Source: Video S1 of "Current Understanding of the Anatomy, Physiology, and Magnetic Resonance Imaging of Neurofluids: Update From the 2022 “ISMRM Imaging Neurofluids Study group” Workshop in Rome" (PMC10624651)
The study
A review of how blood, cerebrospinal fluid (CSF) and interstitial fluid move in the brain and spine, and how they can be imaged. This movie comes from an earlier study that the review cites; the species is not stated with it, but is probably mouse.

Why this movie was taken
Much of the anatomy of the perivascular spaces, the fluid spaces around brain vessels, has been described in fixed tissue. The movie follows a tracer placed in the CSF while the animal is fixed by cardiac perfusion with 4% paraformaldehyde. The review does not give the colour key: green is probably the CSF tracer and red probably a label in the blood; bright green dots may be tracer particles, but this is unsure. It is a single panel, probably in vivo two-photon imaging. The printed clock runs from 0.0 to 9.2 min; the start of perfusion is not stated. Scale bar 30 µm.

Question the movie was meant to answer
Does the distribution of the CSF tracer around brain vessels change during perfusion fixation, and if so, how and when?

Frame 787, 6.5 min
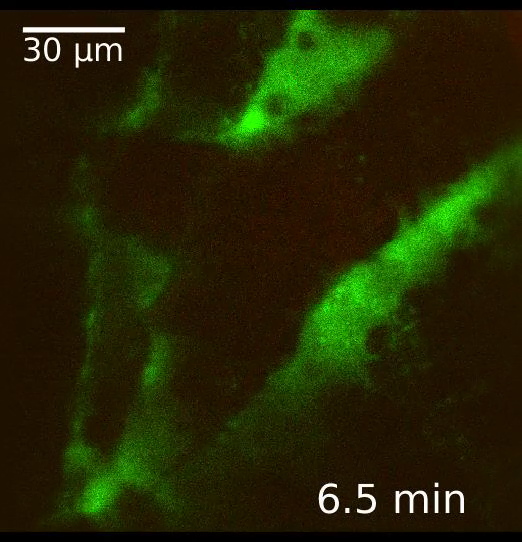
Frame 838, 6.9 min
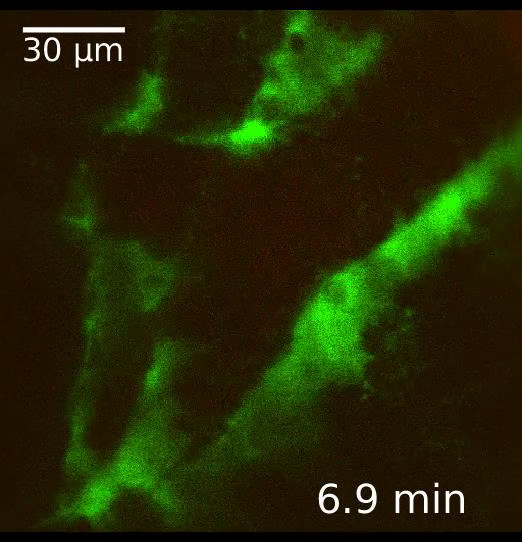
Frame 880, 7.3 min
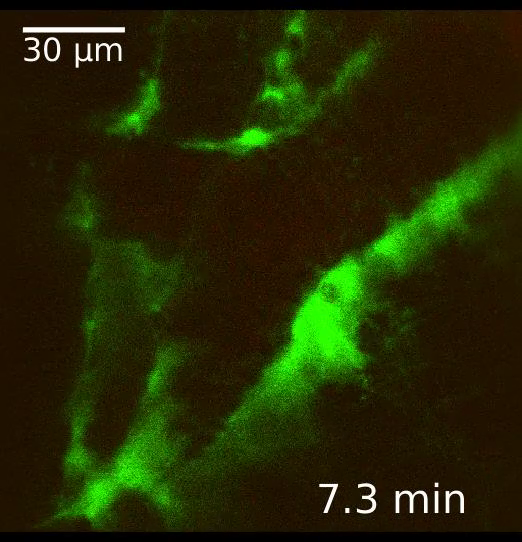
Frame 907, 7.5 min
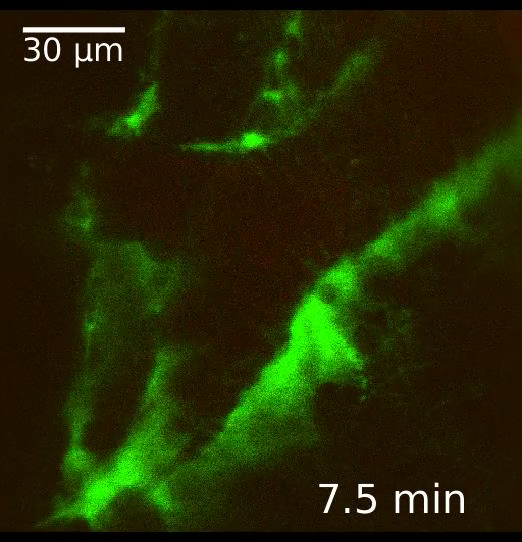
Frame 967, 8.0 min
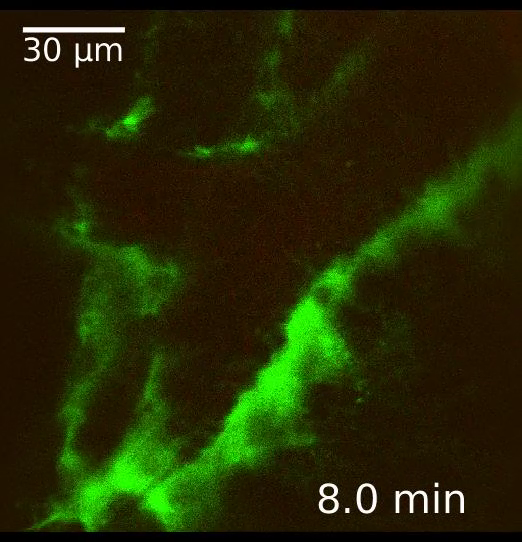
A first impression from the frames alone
Closure sweeps across the field as a slow brighten-sharpen-thin-vanish sequence. Seen: the upper trunk pool empties first (about 6.9-7.3 min). The right-flank signal then peaks beside the trunk (about 7.1-7.5 min), farther down the channel (about 7.7-8.0 min) and near the branches (about 8.2-8.5 min), while a strip beside the crotch sharpens last (about 8.5-9.0 min). Many sites pass through a similar series: broad, bright and sharp-edged, thin, then broken. From the sheets, the right-flank peak moves roughly 80 µm in about 80 s, near 1 µm/s. Established: spreading depolarization travels at millimetres per minute, tens of times faster, so this sequence is unlikely to be one such wave in transit. Inference: a slow squeezing front, fixative penetration or progressive tissue swelling could close the space in order and push fluid ahead of it. A slowly tilting focal plane could give the same sweep.

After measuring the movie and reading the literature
Brain vessel fluid space closes in sequence
After fixative is flushed through the brain, the bright fluid beside one artery peaks and dims first near the trunk and later near its branches, over about two minutes, but one imaging plane cannot tell a moving squeeze from tissue slowly tilting through focus.

What could not be tested comes first. This is one channel in one movie, in one focal plane, with no volume series and no saline-only control, so tilt of the tissue and the cause of closure stay open.

The space beside a brain-surface artery is wide in life and nearly gone in fixed tissue. The first reader saw its late loss pass across the field as a slow wave. Along the right flank the order is real in the pixels: of 13 steps between 14 neighbouring 10-µm segments, 8 peak later, 5 together and none earlier, from 6.77 to 8.42 min, or 0.8-1.1 µm/s. It is uneven, with 90 µm passing within 0.6 min and then a jump. On the left, the farther strands peak before the nearer crotch, so no single front crosses the field.

The described series is only partly general. Eleven of 14 segments narrow, but only 6 of 14 fall below a fifth of their peak and one opens a complete gap. The outer edge steepens in 13 of 14; the vessel-side edge softens in the upper eight and steepens in five lower ones. The first result favours real closing of the channel, the second a plane tilting out of the upper tissue.

Between 7.3 and 8.3 min the flank's total signal stays within about 11% while its centre moves 24-42 µm toward the branches, in 9 of 9 analysis settings. That suggests displaced tracer, but the total rises before and falls after, and a sloping sheet crossing the plane could give the same. In two earlier episodes the channel lost tracer in the opposite order, which tilt or the known retrograde flow could explain.

The reader rightly set aside a single depolarization wave in transit (about 1-5 mm/min). Direct fixative shrinkage is less likely, since slices in PFA keep their extracellular space. Circulation had already been interrupted from about 0.5 min, and the abrupt refilling at 5.0-5.1 min precedes the PFA label, so anoxic swelling or pressure change remain possible, unproven.

The review only says tracer is displaced. The probable original study reports the collapse and retrograde flow; its own figure and movie file could not be opened. What is left as new is the timing along one channel.

Judgement: order confirmed in one flank, the full series only partly; squeezing about 50%, tilt about 40%.

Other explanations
1. Slow tilt or sinking through the focal plane: about 40% as main cause. For: softening of the upper vessel-side edge (8 of 14); drift; in two earlier episodes the same channel lost tracer in the OPPOSITE order (1.6-4.7 min: fraction left 1.0-2.3 in the upper four segments, 0-0.17 in the lower eight; 5.4-5.95 min: 0.87-1.45 in the upper five, 0.38-0.80 in the rest). A plane crossing a sloping sheet can also keep the total steady. Against: narrowing in 11 of 14 with steeper outer edges in 13 of 14. Not excluded. The earlier reversed loss may instead be retrograde flow.
2. PFA acting directly as a shrinking front: about 5%. For: follows PFA. Against: in slices 30-90 min of PFA left extracellular space unchanged, and its authors blame anoxia or dehydration; this is slice tissue, not a pial channel.
3. One spreading depolarization in transit: under 5%. About 1 mm/min or more (model 5 mm/min), at least 15 times faster. It could still trigger slower swelling. Refilling with vessel narrowing at 5.0-5.1 min starts just before the PFA label; cause undecided.
4. Bleaching, display scaling, saturation: under 3%; neighbours rise and fall at different times.

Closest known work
Nearest: PMC6242982 (passages opened; probable origin of the movie). Same: PBS then PFA, collapse of perivascular area from 1.4 to 0.14 of the artery, retrograde flow, tracer entering the wall. Left as new: only the ordered timing and about 1 µm/s along one channel. The flank pattern drifts toward the trunk at 2.5-4.5 min, fitting their retrograde flow if the trunk is upstream; the late bright region shifts the other way.
PMC12175363 (passages opened): reviews tracer rise after death, collapse on fixation, and CSF inflow with vasoconstriction in stroke; no micrometre-scale order.
PMC6594042 (passages opened): closure with endfoot swelling in spreading depression in living mice; no slow sweep in passages read.
PMC10390554 (passages opened): model of depolarization-driven flow, 5 mm/min.
PMC4530226 (passages opened): perfusion fixation loses extracellular space and raises glial cover of vessels; endpoint only.
PMC10521345 (passages opened): PFA on slices does not shrink extracellular space within 90 min; points to anoxia.

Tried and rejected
- Rigid sideways drift as whole cause: 4-5 µm in most windows is too small for a peak shift of about 100 µm. Pool and mid-flank drift unreliable after 7 min (shape change).
- Edge sharpness as a decisive tilt test: outer and vessel-side edges disagree (13 of 14 steepen; 8 of 14 soften).
- Red residual signal as focus landmark: faint and mixed with green bleed-through.
- Single plane front over the whole field: R2 0.41, left order broken.
- Strict conservation of tracer: fails before 7.3 and after 8.3 min.
- Full brighten-sharpen-thin-vanish series everywhere: vanishing in 6 of 14 segments only.
- Corrected from my first draft: centroid range is 24-42 µm, not 26-41; total at 6.3 min is 0.51-0.74; vessel-side widening is 6 of 7 sections, not 'mixed'.

